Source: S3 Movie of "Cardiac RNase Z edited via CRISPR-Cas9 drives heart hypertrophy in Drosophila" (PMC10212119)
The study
RNase Z trims the 3' ends of precursor tRNAs; variants of its human counterpart, ELAC2, are linked to infantile cardiomyopathy. The authors use CRISPR-Cas9 to remove the endogenous gene only in fly heart muscle cells, supply Cas9-resistant wild-type or variant transgenes, and examine heart structure and beating.

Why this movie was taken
It is the control for the adult variant recordings. Genotype tinC-Cas9>gZ+: endogenous RNase Z is knocked out in heart muscle cells and a Cas9-resistant wild-type copy is supplied. A live 7-day-old adult, glued to a slide with its dorsal side exposed, is imaged by label-free optical coherence microscopy. Grey level is backscattered light, not a fluorescent marker. Single panel: a transverse (xz) section of the heart around abdominal segment A1, scanned repeatedly at one position. Acquisition was about 126 frames per second; whether the file keeps every frame or plays in real time is not stated. There is no printed clock; the scale bar length is not given.

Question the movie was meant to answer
How does the heart's cross-section change through its beats in a control adult, in size, shape and rhythm?

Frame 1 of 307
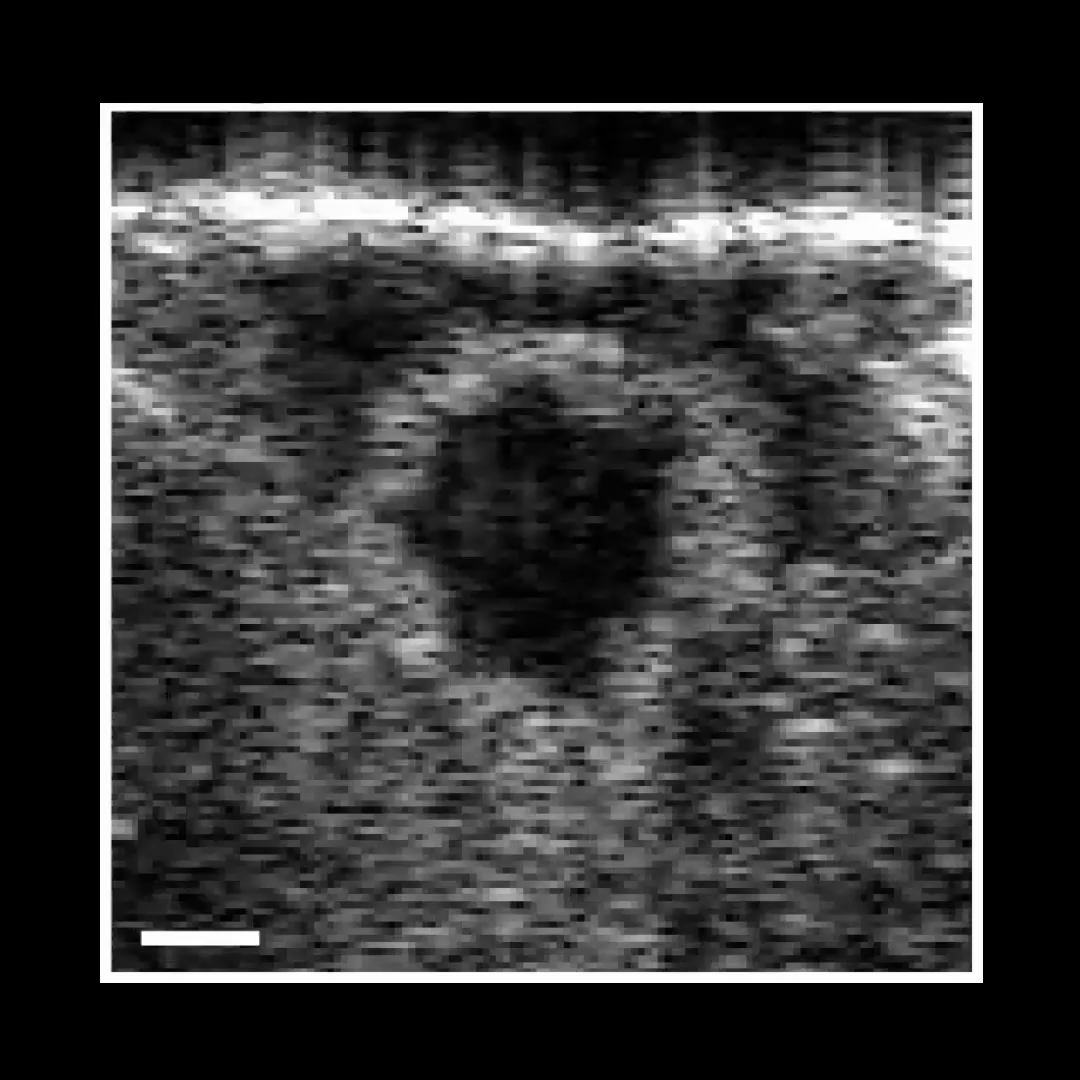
The adult fly heart is a muscular tube just under the dorsal cuticle, cut here across its wide anterior chamber near segment A1. Cuticle and the wall of cardiomyocytes scatter light strongly, while the hemolymph inside scatters little, so the lumen appears as a dark space enclosed by a brighter wall beneath the dorsal body surface. From other work, the beat is myogenic: calcium release drives mainly circular myofibrils to squeeze the lumen, and relaxation, helped by elastic recoil and suspending alary muscles, lets hemolymph refill it through valved ostia.

Cardiomyocytes also need mature tRNAs to make proteins in the cytosol and the respiratory chain in mitochondria, and RNase Z trims tRNA precursors in the fly's nucleus and mitochondria (PMC4666369). Here the heart muscle's own gene is targeted by Cas9 while a resistant wild-type copy supplies the enzyme, so the recording provides a baseline of beating against which variants can be judged.

The chamber is probably at least partly contracted now. Its lumen is only about two scale bars wide, somewhat deeper than wide and tapered ventrally, its wall is thick, and a low-scattering space separates its roof from the cuticle, as if shortened muscle had drawn the tube inward. A single frame cannot fix the phase; the coming beats must set the range.

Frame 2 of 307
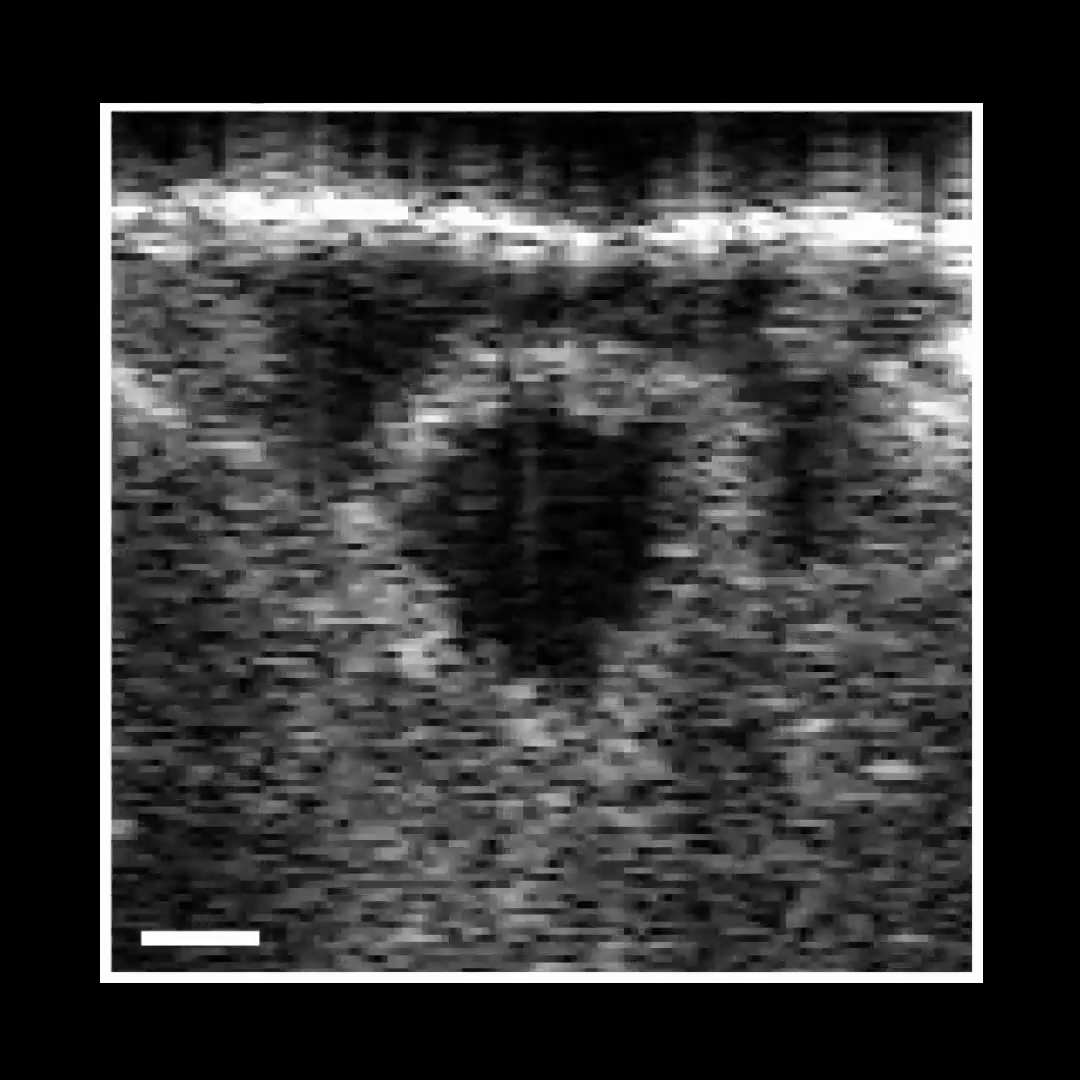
The cardiomyocytes are probably finishing a squeeze. The roof dips inward and one side wall moves toward the midline, so the already small lumen loses roughly another tenth of its area from its dorsal half, down to about two scale bars wide, while its floor stays at almost the same depth. The cuticle above does not move, so this is the heart wall moving rather than the whole fly shifting. The low-scattering space outside the dorsal shoulder of the heart on one side also widens, as expected if the wall is being drawn inward as a unit.

Shortening circular myofibrils would do this, and the dorsal wall band looks slightly thicker, consistent with muscle that shortens and bulges at constant volume, although speckle blurs its edges. The unequal movement may reflect ventral and lateral attachments that restrain parts of the wall; that is a guess. So small a step in a chamber that is already narrow and thick-walled favours late over early systole. The other possibility is a squeeze that has only begun, and that would need the lumen to keep shrinking.

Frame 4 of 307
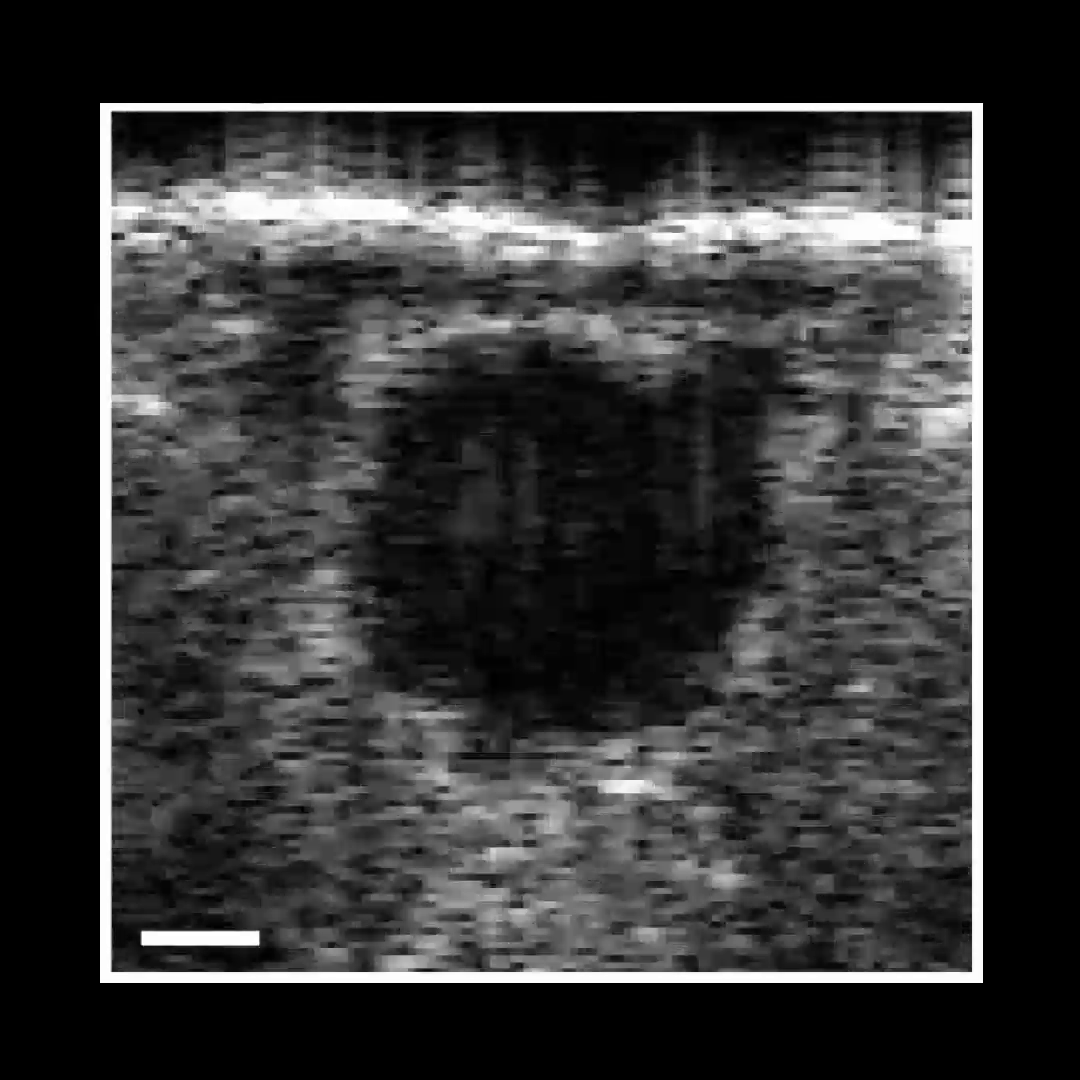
The cardiomyocytes are relaxing and the chamber is filling. The lumen widens from about two to three and a half scale bars and deepens as well, nearly tripling its cross-section, with the larger gain in the second of the two frame steps. The wall moves outward on all sides beneath a still cuticle. Its dorsal band thins and its tapered outline rounds up, while the low-scattering spaces beside the heart's dorsal shoulders shrink as the heart takes up their room. This abrupt re-opening confirms that the preceding small, thick-walled chamber was at the end of its squeeze.

Relaxation in other fly hearts follows calcium reuptake into the sarcoplasmic reticulum and cross-bridge detachment, and that is the likely cause here. Elastic recoil and the suspending alary muscles probably then pull the wall open, drawing in hemolymph, though neither calcium nor flow is visible. Whether this is full diastole remains open.

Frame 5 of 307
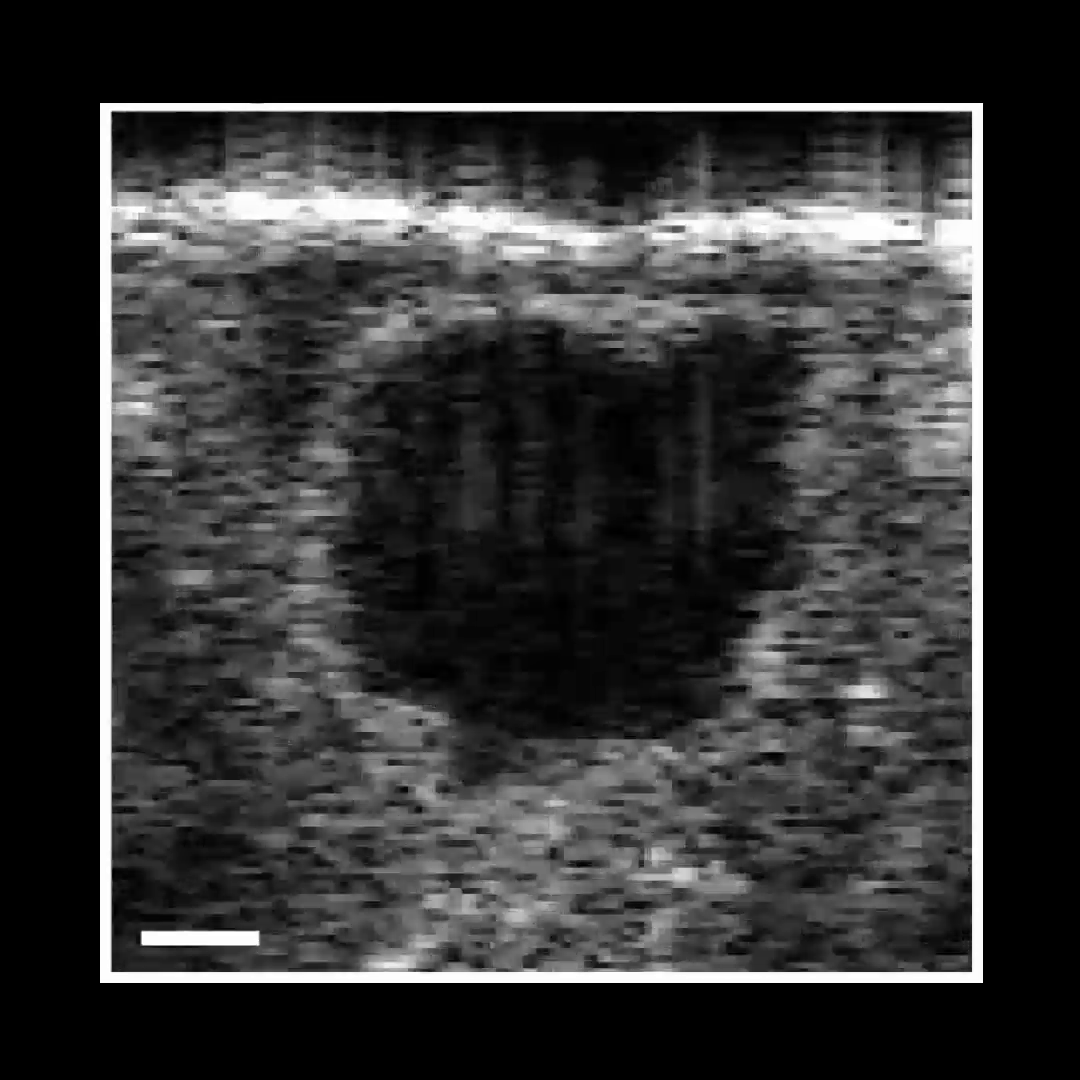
The chamber is still filling, but more slowly, so the heart wall is probably nearing the end of its relaxation. The lumen widens from about three and a half to nearly four scale bars, a much smaller gain than in the step before. Both side walls move outward and the roof rises slightly toward the still cuticle, while the floor hardly shifts, so most of this late filling is lateral.

The fast-then-slow course fits cardiomyocytes that have already lost most of their active tension. The pull of the alary muscles and elastic recoil would then be increasingly opposed by passive stiffness, from elastic sarcomere proteins and the collagen-like matrix around the heart; neither force can be seen here. The ventral longitudinal muscle layer known under the adult heart may hold the floor, and the persistent inward bulge of the roof suggests a local thickening or attachment. Whether the chamber has reached full diastole depends on whether it widens further.

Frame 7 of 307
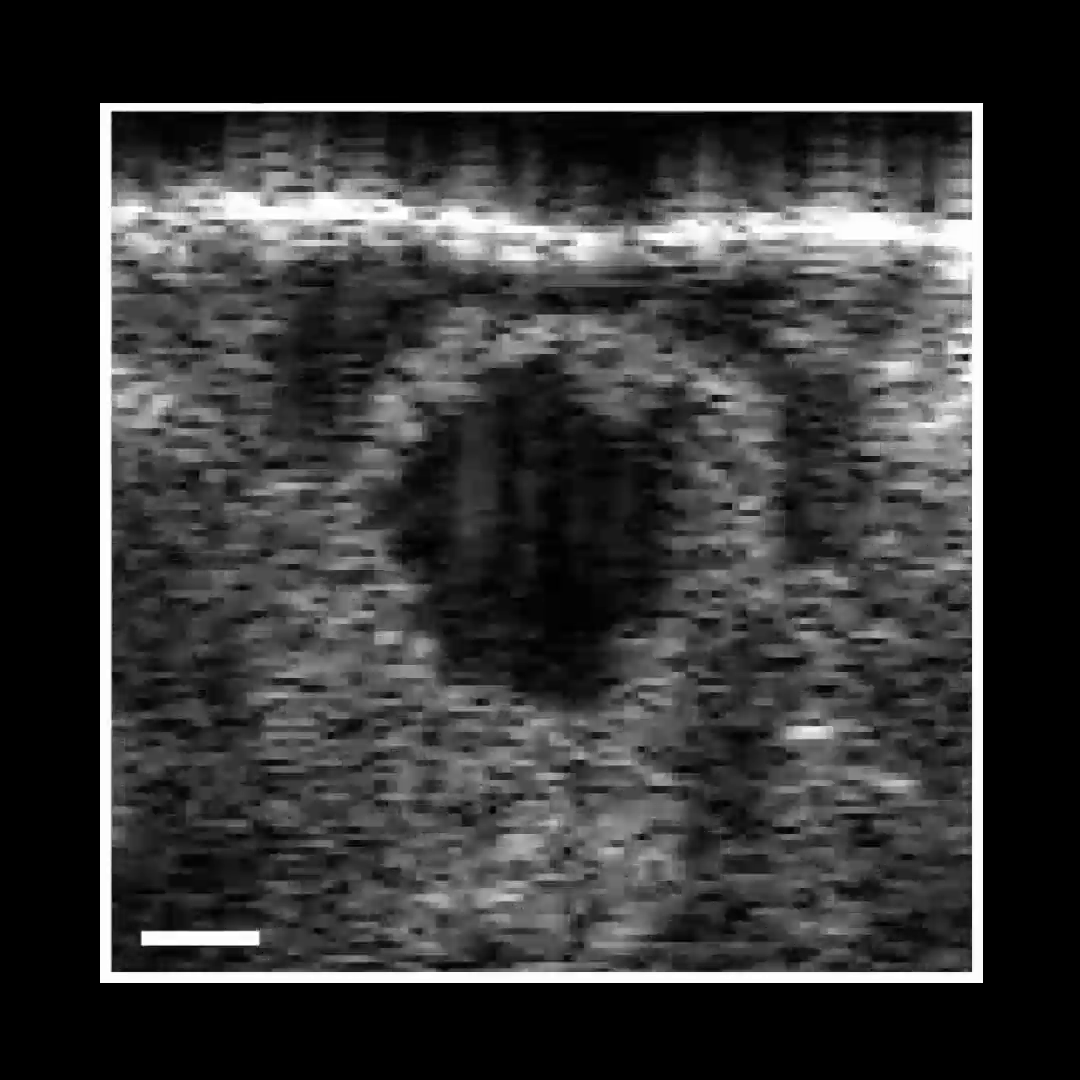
The cardiomyocytes have begun a new contraction. The chamber narrows only slightly in the first step, with part of its roof still bulging toward the cuticle, then collapses quickly in the second. Its lumen falls from nearly four to about two and a half scale bars wide and loses roughly half its area, with more loss in width than in depth. This fits circular myofibrils building force, probably after calcium release, and driving hemolymph along the tube, though neither calcium nor flow is visible.

The side wall and roof thicken clearly, stronger support for shortening muscle than the earlier hint. Low-scattering space opens around the heart, and a bright spot in neighbouring tissue shifts medially and ventrally, so the wall probably tugs on its attachments.

The previous frame was therefore close to this beat's end-diastole, with no long pause before systole. At 126 frames per second this would be implausibly fast for a fly heart, so the file probably omits frames.

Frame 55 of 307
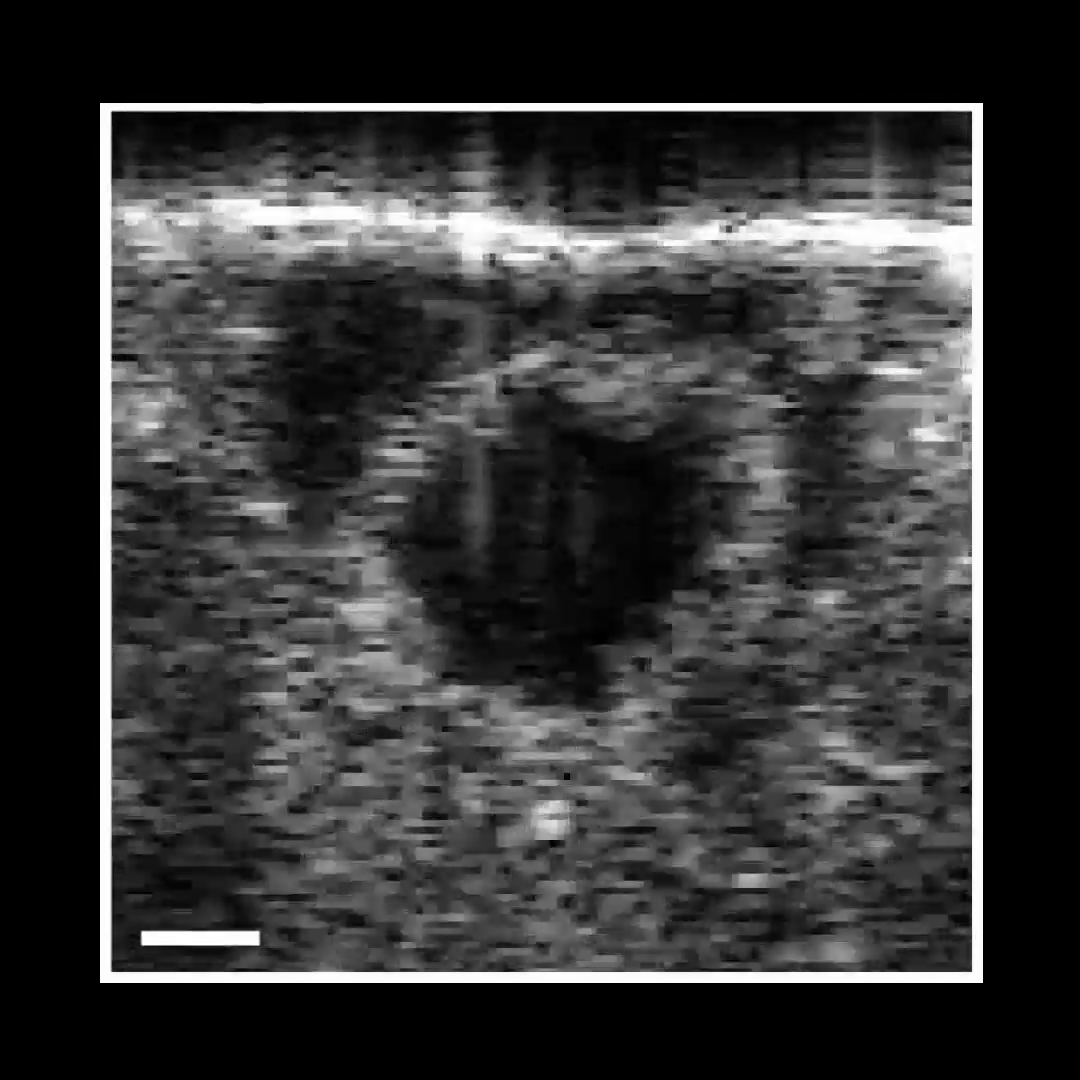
The heart wall is still beating, and over about nine beats it has returned to nearly the same contracted size each time, while its filling varies from beat to beat. In the latest beat the lumen narrows from nearly four scale bars at its fullest to just under two at its smallest, losing about 70% of its area. A beat takes five to six and a half frames, and the longer ones generally fill the chamber further. That is expected if refilling depends on the time the muscle stays relaxed, though so few frames per beat also make some peaks easy to miss. Such short cycles support the idea that the file omits frames.

The chamber is only slightly wider now than in the earlier systole, but it is opening. The wall does not retrace its path: the roof sits deeper, bulging inward, and the low-scattering space beside one dorsal shoulder is larger, as it also was just before the previous filling. In the beats so far, an opening chamber is broader and shallower than an emptying one of the same area. Probably some wall regions relax before others, or attachments still hold the heart ventrally until recoil and alary muscles lift it. An equal width therefore need not mean an equal mechanical state.

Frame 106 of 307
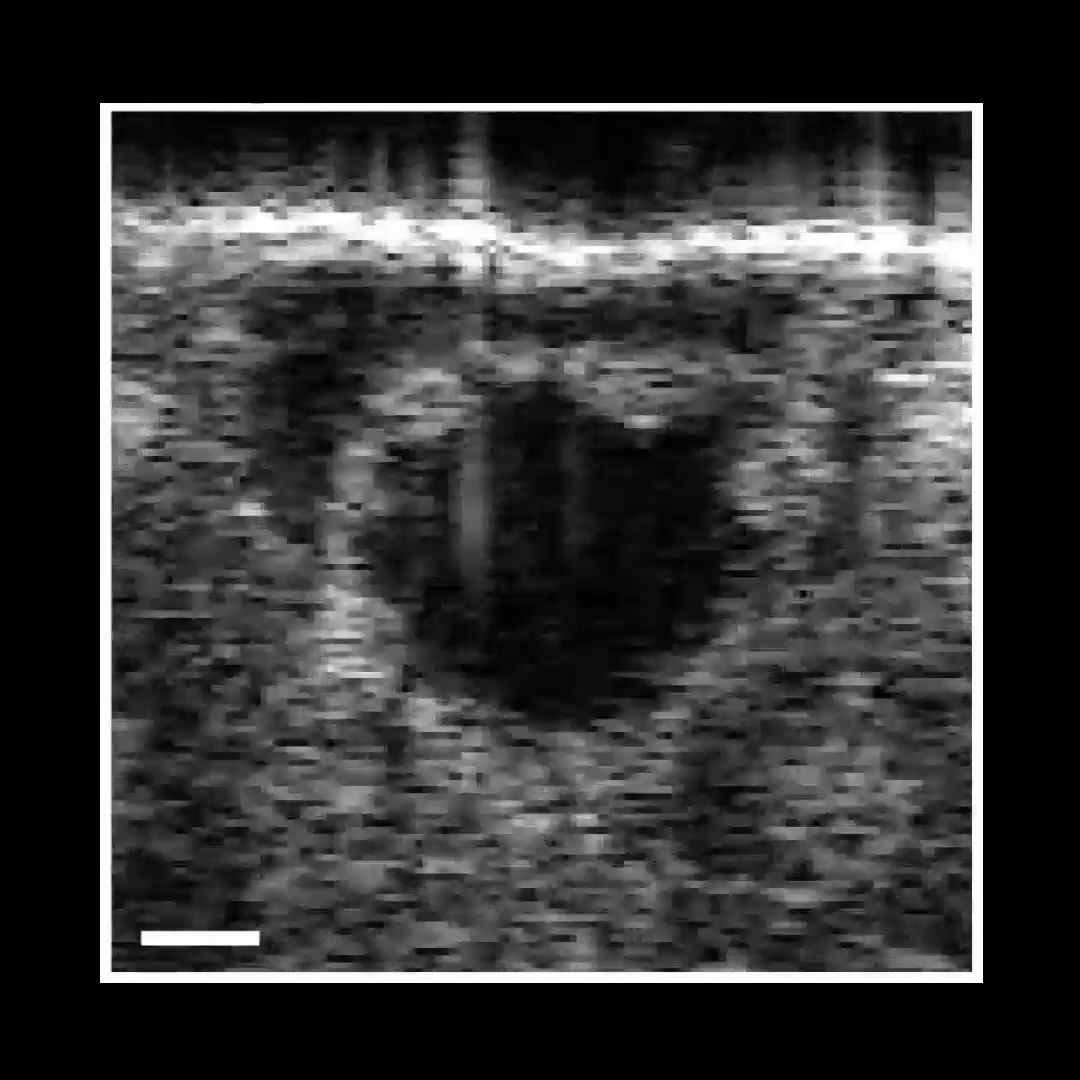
The heart has shifted to a slower beat with deeper filling. Just after the previous note the cardiomyocytes stayed relaxed unusually long: one beat lasted about eight frames, and the lumen reached over four scale bars wide, the fullest chamber so far. Beats then settle at seven frames, steady to within a fraction of a frame, where earlier ones took under six. The chamber fills to about four scale bars, some 15% more area than before, and squeezes to about two, losing roughly three-quarters of its area. The added time lies in the open phase, not in the squeeze, which argues against a mere change in how frames were kept. Longer filling time probably explains the larger chamber. Intact adult flies periodically reverse the direction of heartbeat peristalsis (PMC5362267), so a change of pacemaker or direction is possible, but one section cannot show it.

In the latest beat the muscle stays relaxed briefly near full diastole, then empties the chamber mostly in two quick steps, with little further loss near end-systole. Its shortening is probably meeting rising resistance from the thickened, compressed wall, and the lumen never closes. Re-expansion then starts abruptly, probably by recoil and alary-muscle pull as cross-bridges detach. The chamber is now partway through that filling. The off-centre roof bulge recurs in the same place as it fills, favouring a fixed anatomical feature over chance deformation.

